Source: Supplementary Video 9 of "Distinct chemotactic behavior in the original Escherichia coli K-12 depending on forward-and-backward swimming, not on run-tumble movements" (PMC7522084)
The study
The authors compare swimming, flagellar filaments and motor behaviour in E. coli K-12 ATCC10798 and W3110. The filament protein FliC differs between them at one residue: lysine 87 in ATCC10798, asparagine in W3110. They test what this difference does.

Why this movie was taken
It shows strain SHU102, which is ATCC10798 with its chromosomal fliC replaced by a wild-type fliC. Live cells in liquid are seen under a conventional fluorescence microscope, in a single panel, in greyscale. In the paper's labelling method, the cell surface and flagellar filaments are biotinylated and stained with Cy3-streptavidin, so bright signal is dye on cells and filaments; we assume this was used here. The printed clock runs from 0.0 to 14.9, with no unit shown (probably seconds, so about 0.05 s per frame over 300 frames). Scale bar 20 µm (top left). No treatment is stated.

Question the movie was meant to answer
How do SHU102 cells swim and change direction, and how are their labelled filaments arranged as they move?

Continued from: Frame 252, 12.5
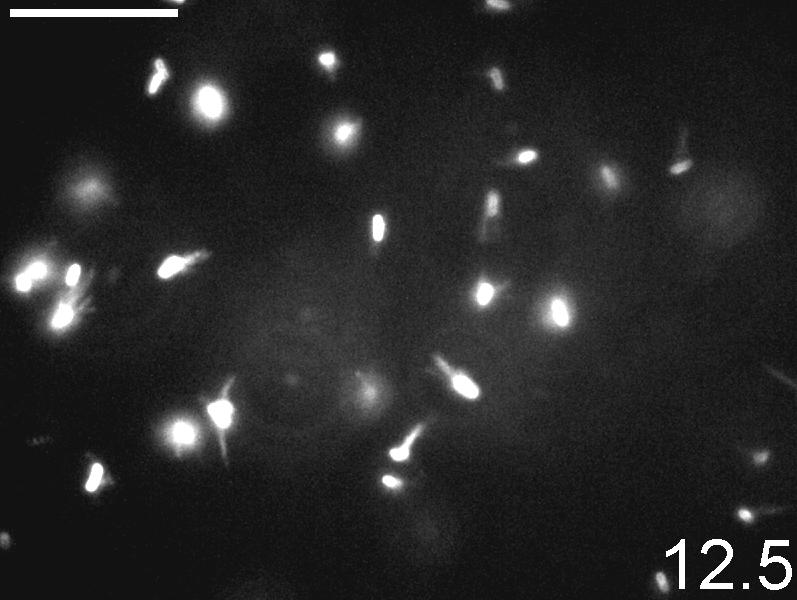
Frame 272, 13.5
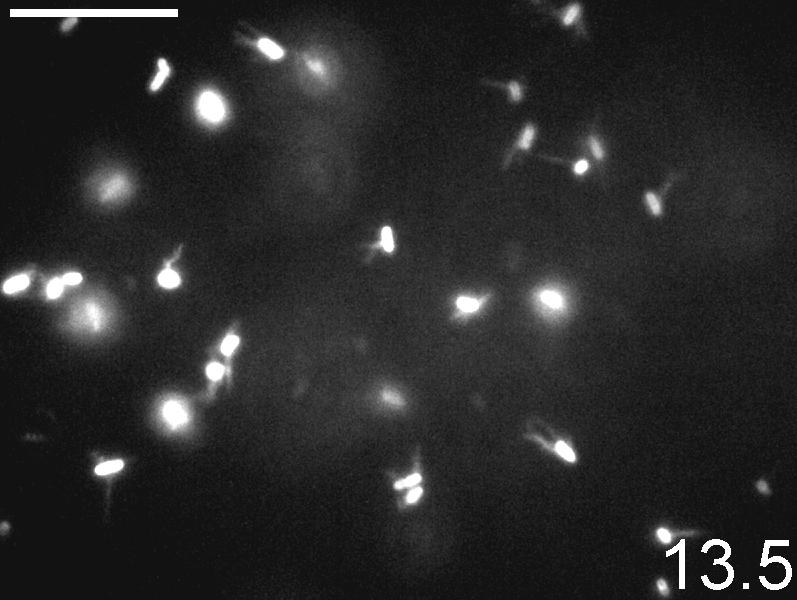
Unbundling costs these SHU102 cells anything from nothing to a full stop, presumably depending on how many motors turn clockwise. The large runner from mid-field holds about 14 µm/s while its tail broadens and parts into two strands from about 13.1, so the filaments can push as more than one group. A cell entering at the upper left runs at about 12 µm/s, its tail just beginning to split at 13.5.

Left of centre, a cell opens its single tail into several strands by 12.9, barely travels, and has one tail on a different side from 13.4; whether a new run follows is not yet clear. At the lower left, another nearly stationary cell carries strands at both ends until about 13.2 and then has one tail below its body.

The overlapping pair drifts upward at about 6 µm/s with splayed strands, then resolves into two bodies by 13.5, supporting the earlier two-cell reading. Below mid-field, a single-tailed swimmer stalls on meeting its neighbour and its tail loosens, although a main strand persists; so contact may sometimes obstruct running, although a coincident tumble is possible.

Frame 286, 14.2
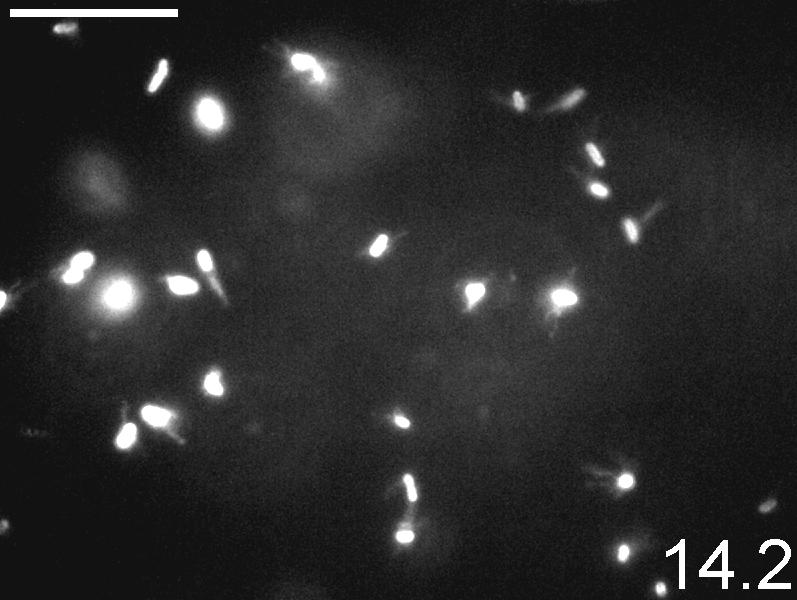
One pause in these SHU102 cells ends in a fast run while other runs stall, consistent with motors switching independently in each cell. At the left, the overlapping pair comes apart: the upper cell gathers its strands into one tail by 13.8 and runs at about 14 µm/s, while its partner stays nearly put, short strands pointing in changing directions.

The large runner holds about 13 µm/s with a divided tail until 14.1, then stops with its strands fanned, so more of its motors probably turned clockwise. At the lower left, a cell rises at about 8 µm/s until strands appear at both ends at 14.1; by 14.2 they lie only in front and it has halted, probably a tumble beginning.

The cell left of centre reopens its tail at 13.6 and barely travels, so its brief gathering did not restore a run.

Below mid-field, one partner leaves at about 9 µm/s but slows sharply by 14.2. The forked-tail runner slows from about 12 to 4 µm/s on reaching another cell, so obstruction remains possible.

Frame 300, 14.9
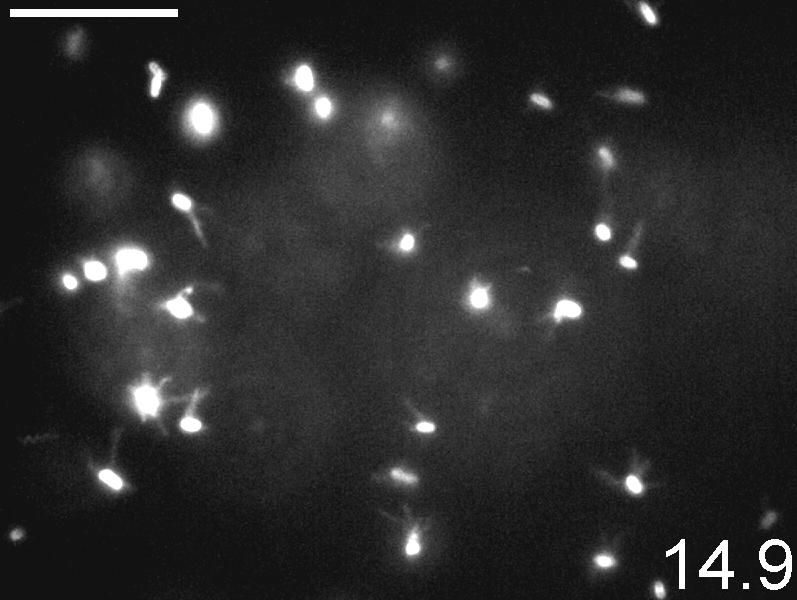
SHU102 cells split apart and regather their filaments side by side to the end of the movie, so each cell probably switches its own motors independently. At the lower left, the halted riser completes the tumble suspected earlier: the strands ahead of it now trail, and it leaves downward, nearly the reverse of its former heading, averaging about 8 µm/s before its bundle is fully single. The cell beside it stays within about 2 µm and by 14.8 has separate strands radiating all round its body, as expected if most motors turn clockwise. Above, a third cell throws out strands at 14.3, has one tail by 14.5 and runs at about 10 µm/s, but the tail divides again by 14.9.

The single-tailed runner at the left slows from about 14 to 8 µm/s as its body turns and a side strand opens. The large former runner remains stalled.

Near the left edge, a faint wavy strand without a body stays within about 1 µm and only tilts, probably a detached filament keeping its FliC-built helix without a motor. Its turns lie about 0.8 µm apart, close enough that it may be in a curly-type form.

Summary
SHU102 cells swim by gathering several motor-driven FliC filaments into a trailing bundle, and they lose thrust or reorient when it comes apart. In E. coli generally, counterclockwise rotation bundles filaments and clockwise rotation releases them; rotation itself was not resolved here. If the clock is in seconds, bundled cells mostly ran at about 8–17 µm/s throughout. Some arced with single tails (0.0–3.7; 4.1–5.0; 11.2–11.8), and bodies swung around intact bundles (5.0–5.8). Other cells loosened briefly and ran on (4.1–4.8), or splayed, slowed and set off anew (6.8–7.4). Some pauses were long: one large cell ran at about 12 µm/s until 7.7, stalled as its strands opened and closed, regathered by 11.4, ran on at up to 14 µm/s with a divided tail, then stalled again by 14.2. At the lower left, a cell halted at 14.2 and left in nearly the opposite direction by 14.9. Neighbours bundled and splayed at different times, so cells probably switch independently, although contact may have slowed some.

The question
SHU102 cells run body-first, usually with one trailing bundle (0.0, 5.8, 11.8); filaments lay behind the body in nearly nine-tenths of the fast-moving images that could be scored. They change direction in two ways. One is curving with the bundle intact: of 40 runs that turned noticeably, 29 turned in the same sense, as expected if many swim close to glass, where non-tumbling E. coli circle clockwise (PMC4438609). The other is splaying the filaments, slowing, then regathering them on a new side (6.8–7.4, 14.1–14.9). Intermediate cells push with forked or loose tails (12.5–13.5). The movie answers the question clearly for filament arrangement, but only partly for mechanism: motor direction is inferred, glass contact is uncertain and cells leave focus. Without the parent or W3110 alongside, it cannot show what residue 87 changes.

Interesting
1. Divided bundles can still drive fast runs: one forked-tail cell held about 13–14 µm/s at 13.1–14.1 and another about 12 µm/s. In trapped E. coli, a single filament in the curly-1 form cut running to 18% of the time (PMC3917375), so perhaps both groups here still turned counterclockwise. I am confident of the observation, not the cause. High-speed imaging of filament handedness together with speed would test it.

2. Bundles can re-form at the opposite side of the body, reversing swimming direction (14.1–14.9). Either pole may be able to lead, or the body may flip; jammed E. coli can even reverse without any motor switching (PMC7326100), and this cell halted beside a neighbour. I am moderately sure. Marking one pole, tracking cells in three dimensions and adding a cheY mutant would separate these.

3. Several cells splay or stall for far longer than a typical tumble, one for about 3.5 s. Surface contact or high clockwise bias could explain this. Light damage is less likely to be the main cause, because cells slower than 4 µm/s made up about 40–50% of those tracked from start to end, with no steady rise. Comparing cells far from glass, under dim, strobed light, with a cheY mutant would test these.

